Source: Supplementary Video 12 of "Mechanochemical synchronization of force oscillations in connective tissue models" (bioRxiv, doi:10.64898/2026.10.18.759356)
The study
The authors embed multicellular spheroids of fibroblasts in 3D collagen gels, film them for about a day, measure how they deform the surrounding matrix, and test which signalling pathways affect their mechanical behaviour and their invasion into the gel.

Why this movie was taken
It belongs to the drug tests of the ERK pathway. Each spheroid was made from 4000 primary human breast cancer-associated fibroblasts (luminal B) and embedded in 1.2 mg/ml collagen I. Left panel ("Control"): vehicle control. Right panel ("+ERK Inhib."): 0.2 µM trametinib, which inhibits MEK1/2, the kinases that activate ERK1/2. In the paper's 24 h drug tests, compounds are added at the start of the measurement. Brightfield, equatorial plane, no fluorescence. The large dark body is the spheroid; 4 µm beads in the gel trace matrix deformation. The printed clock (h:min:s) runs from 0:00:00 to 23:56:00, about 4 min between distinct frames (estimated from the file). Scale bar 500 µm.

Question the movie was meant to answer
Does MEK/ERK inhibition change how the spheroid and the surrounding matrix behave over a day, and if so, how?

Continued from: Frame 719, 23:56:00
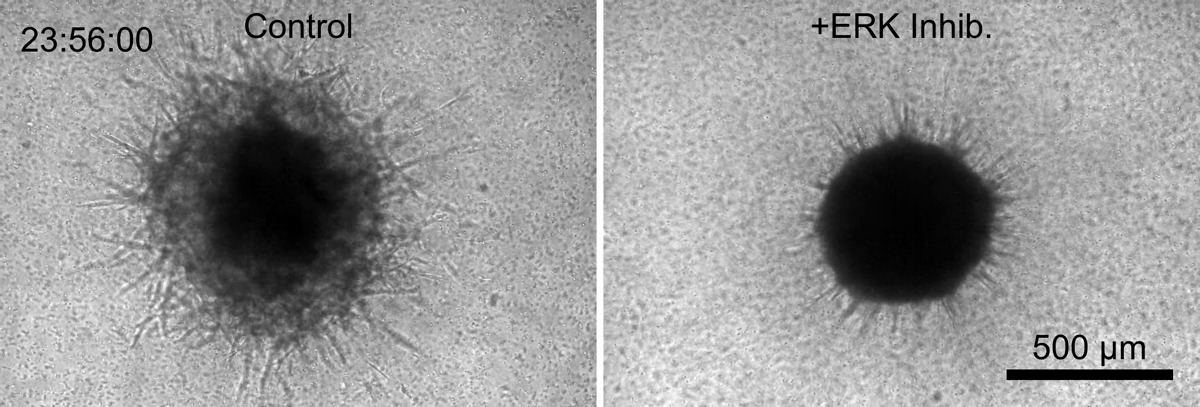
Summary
Cancer-associated fibroblasts hauled in their matrix from the start. Only the control pulled in strong collective pulses and then spread out along the gel. Surface cells probably gripped collagen through integrins and pulled with actomyosin, and the fibre network carried that pull beyond 600 µm. By 0:08 each gel had moved 2-3 µm toward its spheroid. By 2:08 it had moved about 50 µm at 450 µm from the control's centre and 75 µm at the same distance around the treated mass.

From 2:08 the control gel began to spring outward on all sides and be reeled in again. Between about 4:30 and 21:45 it did so roughly every 15-25 minutes, by up to about 8-11 µm. Control cells built a dense radial fringe by 7:24, and a loose layer swelled beyond the poles by 10:24 and spread around the rim by 16:24. By 23:56 the control had a sheath roughly 700 µm across around a core that had shrunk only slightly, with long strands projecting beyond it. Its net inward pull flattened after about 15:44 and its pulses faded after about 21:45.

Trametinib-treated cells pulled smoothly all day and extended spikes, but their gel almost never recoiled by more than 1 µm. The mass kept a sharp edge and widened only from about 420 to 540 µm. No cell clearly detached from either spheroid.

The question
The movie answers this well for this pair of spheroids. MEK inhibition strongly reduced invasion: a difference in the fringe is visible at 7:24, and at 16:24 and 23:56 the control has a broad sheath while the treated mass stays compact. It also nearly abolished the collective force pulses, about 60 outward recoils in the control against six small ones in the treated gel.

It did not weaken the sustained pull. At equal distance the treated gel moved inward by about 290 µm over the day, against 190 µm for the control, and was still creeping in at the end. That excess may be gel or spheroid variation: another untreated spheroid in the study moved its gel by about 235 µm, with the same kind of pulses. This is one spheroid per condition with no ERK readout, so the link to ERK rests on the drug's known target.

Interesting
1. The pulses were lost while steady contraction persisted, so rhythm and mean pull are separable. ERK influences adhesion disassembly and myosin regulation in other cells (PMC9573968), and collective twitching of unknown origin is known in luminal B breast cancer cell spheroids (PMC7192581). ERK may therefore serve the relaxation step of a shared feedback, or its spread between cells. I am confident of the pattern, not the cause. An ERK biosensor filmed with bead tracking, and adding or washing out the drug during pulsing, would test it.

2. The control's loose sheath may not be typical. Two other untreated spheroids from the same study kept a dense, sharp body with long strands at 20 and 24 h, while a ROCK-inhibited one formed a similar loose layer. The lack of long invading strands under trametinib is thus the safer drug effect. Replicates with labelled membranes and nuclei would separate spheroid variation from a need for ERK in cell release.

3. The treated body widened by about a quarter while staying opaque. It could be flattening, gathering collagen and beads, or growing; proliferation seems unlikely under this drug. The widening is fairly certain, the cause is not. Confocal or light-sheet volumes with nuclear counts, EdU and labelled collagen would tell.

